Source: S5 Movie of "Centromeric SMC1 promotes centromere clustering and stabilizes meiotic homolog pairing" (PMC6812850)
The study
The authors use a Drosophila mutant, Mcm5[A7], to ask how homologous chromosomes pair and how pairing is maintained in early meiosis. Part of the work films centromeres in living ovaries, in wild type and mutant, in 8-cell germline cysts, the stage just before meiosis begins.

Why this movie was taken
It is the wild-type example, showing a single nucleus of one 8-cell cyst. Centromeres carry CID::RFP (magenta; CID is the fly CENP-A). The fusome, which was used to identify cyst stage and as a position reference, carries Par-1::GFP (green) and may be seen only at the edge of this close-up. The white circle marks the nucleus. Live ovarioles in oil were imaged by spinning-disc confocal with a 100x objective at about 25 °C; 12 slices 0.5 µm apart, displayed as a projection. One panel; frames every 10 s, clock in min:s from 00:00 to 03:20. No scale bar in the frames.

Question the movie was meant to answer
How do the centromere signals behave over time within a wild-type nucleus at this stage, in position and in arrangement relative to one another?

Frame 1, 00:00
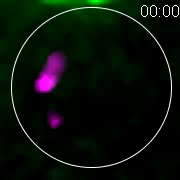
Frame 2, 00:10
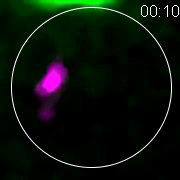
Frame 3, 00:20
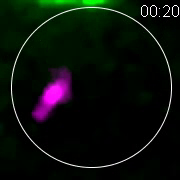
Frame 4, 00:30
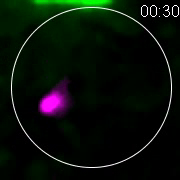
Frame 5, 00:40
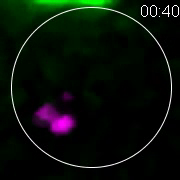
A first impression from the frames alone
The main cluster nearly always has a weaker CID companion on its fusome-facing side, even when its direction of travel reverses. Seen: a weaker lobe or focus lies fusome-ward of the bright focus at 00:00, 00:20-00:30, 00:40-01:00 (a separate faint focus), 01:10 (arm) and 01:20 (shoulder). It lies there again from 01:50 to 03:00 and at 03:20. The usual gap is about 0.1 to 0.18 nuclear diameters. The companion leads as the cluster runs toward the fusome, but it trails from 02:40 to 03:00 as the cluster returns, so it is not simply a leading or blurred edge. The cluster also moves roughly 100 degrees around the nuclear centre from 00:10 to 01:00, while the companion's bearing hardly turns. Rigid spin about the viewing axis should have turned that bearing with it. Inference: centromeres or their envelope attachments may keep a polarity toward the fusome side, perhaps through microtubules organised there, while the nucleus or the centromeres move. Caveats: the companion may be different centromeres at different times, consecutive frames are not independent, and 01:30-01:40 and 03:10 are exceptions.

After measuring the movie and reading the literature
Fusome-facing centromere companion is not a rule
In one normal fly germ-cell nucleus a fainter centromere spot often lies on the fusome side of the brightest one, but a neighbouring normal nucleus shows the opposite for about three minutes, so this looks like a slowly changing arrangement carried by known nuclear movement, with the cause untested.

Before meiosis, fly germ-cell nuclei move vigorously, carrying centromeres attached to the envelope. The first reader saw a weaker CID signal on the fusome side of the brightest cluster and proposed a polarity toward the fusome.

What could not be tested: the movie is a projection, so rotation is inferred, and no microtubule or LINC perturbation is available. One test also went against my preferred cause: in this nucleus, rolling fits no better than a bearing that simply stays fixed (16° vs 13° and 28° vs 27° error).

Seen: of 19 frames with a nearby secondary signal, 16 have one within 60° of the fusome if any lobe counts, but 11 if the brightest secondary must count. Asymmetry without choosing lobes gives 9 of 21. The companion does stay upward through the reversal near 02:40, which argues against smear. But shifting companion offsets in time against the cluster's path still gives 12-16 of 19. The bearing is slow-changing; nothing shows that it follows the fusome.

The reader's key argument was that an in-plane turn of about 100° should have turned the bearing. That holds only for spin about the viewing axis. Rolling about axes in the image plane predicts 65-81° in frames 1-8, against 41-85° observed, while spin predicts up to 172°. Rolling is allowed, not proven.

Other nuclei speak against a rule. The excerpt is frames 30-50 of S3 (correlation 0.88), which confirms that the green edge is the cyst's own fusome. In one nucleus on the opposite side of that fusome, the weaker focus faces away in 18 of the first 20 frames and toward it in all 27 later frames with a detected pair. The S5 nucleus before the excerpt scores 12 of 24. Pooled wild-type pairs reach 39-44% within 60°, little above the 33% expected; mutant pairs reach 24-27% and S6 2 of 21. In S6 and the top nucleus rolling beats a fixed bearing, but errors are large and spin fits some stretches better, notably S6 frames 13-21.

The source paper shows these foci in Fig 3b and measures covered volume, not orientation. A review from the imaging laboratory describes fusome-microtubule-driven nuclear rotations at this stage; the primary 2015 paper was not available to read. Claim kept: in two wild-type nuclei the bearing between foci persists for minutes, and in one of them it reverses relative to the fusome. Known rotation is the likeliest cause (about 60%); a weak fusome bias cannot be excluded.

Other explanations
1) Lasting fusome-side polarity. For: 16/19 frames in S5 and the direction scan peak; fixed bearing fits S5 as well as rolling; pooled wild-type pairs 39-44% within 60°, slightly above 33%. Against: opposite side for about 3 min in a neighbouring nucleus; this nucleus before the excerpt 12/24; time shifts give 12-16/19; mutants 24-27% and 2/21, though a mutant cannot exclude a wild-type feature. About 8%.

2) Free choice among several foci plus geometry. For: 16 falls to 11 with a fixed choice; the random 'any' level is already 8.1. Against: does not alone give the sustained 01:50-02:50 run. Contributes; about 15% as main cause.

3) Independently moving foci that happen to lie upward, without whole-nucleus rolling. For: rolling is no better than fixed bearing in S5; the left-hand focus moves separately. Against: foci in the top nucleus and S6 change bearing together with cluster motion, roughly. About 15%.

4) Motion smear in the z-stack. For: steps up to 0.27 diameters. Against: smear should flip on reversal; separate foci at 00:50, 02:00, 02:40. About 2%.

5) Wrong fusome or green bleed-through: rejected, S5 maps to S3 frames 30-50 at correlation 0.88 with no rotation, under the cyst's own fusome arm.

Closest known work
Nearest: PMC7140621 (opened at passages), review by the live-imaging laboratory: in 8-cell cysts nuclei undergo dynein-dependent rotations, centromeres at about 300 nm/s, driven by microtubules nucleated mainly from the fusome, with Klaroid and Klarsicht dots co-localising with centromeres. Same: stage, movement. Left as new: only that foci can hold a mutual bearing for minutes, in a few nuclei; no fusome rule survives.

PMC9140367 (opened at passages), review: Klaroid/Klarsicht tether centromeres and drive nuclear rotation, citing Christophorou 2015. That primary paper was not found by search and was not read, so it may report orientation.

PMC3868581 (opened at passages): same CID::RFP; Par-1::GFP live imaging; centromere movements 'highly dynamic', not a static Rabl arrangement. No orientation to the fusome in the passages read.

PMC7612008 (search result only): the fusome recruits Patronin; makes a fusome cue plausible.

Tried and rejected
My first reading, that rolling specifically explains S5, was weakened: a fixed bearing fits equally well, so its likelihood was cut from 80% to 60%. First S5-S3 matching gave no output, redone in a check. First scoring of the top S3 nucleus missed faint foci and was rerun with a lower threshold. In that nucleus brightest and second focus swap rank around frames 5-7, gaps are wider (0.3-0.4 diameters early), and its centre is assumed. The first scoring gave it 14/19 within 60° of the nearest fusome point, because it missed most early frames. The 'left' nucleus has companions in 2 frames and the 'right' in 10 (4 within 60°; identity uncertain); neither decides. In the pooled S3/S4 scoring nuclei were not segmented, so some pairs may join neighbouring nuclei. Pairings of foci across frames in the rotation tests were made by hand.

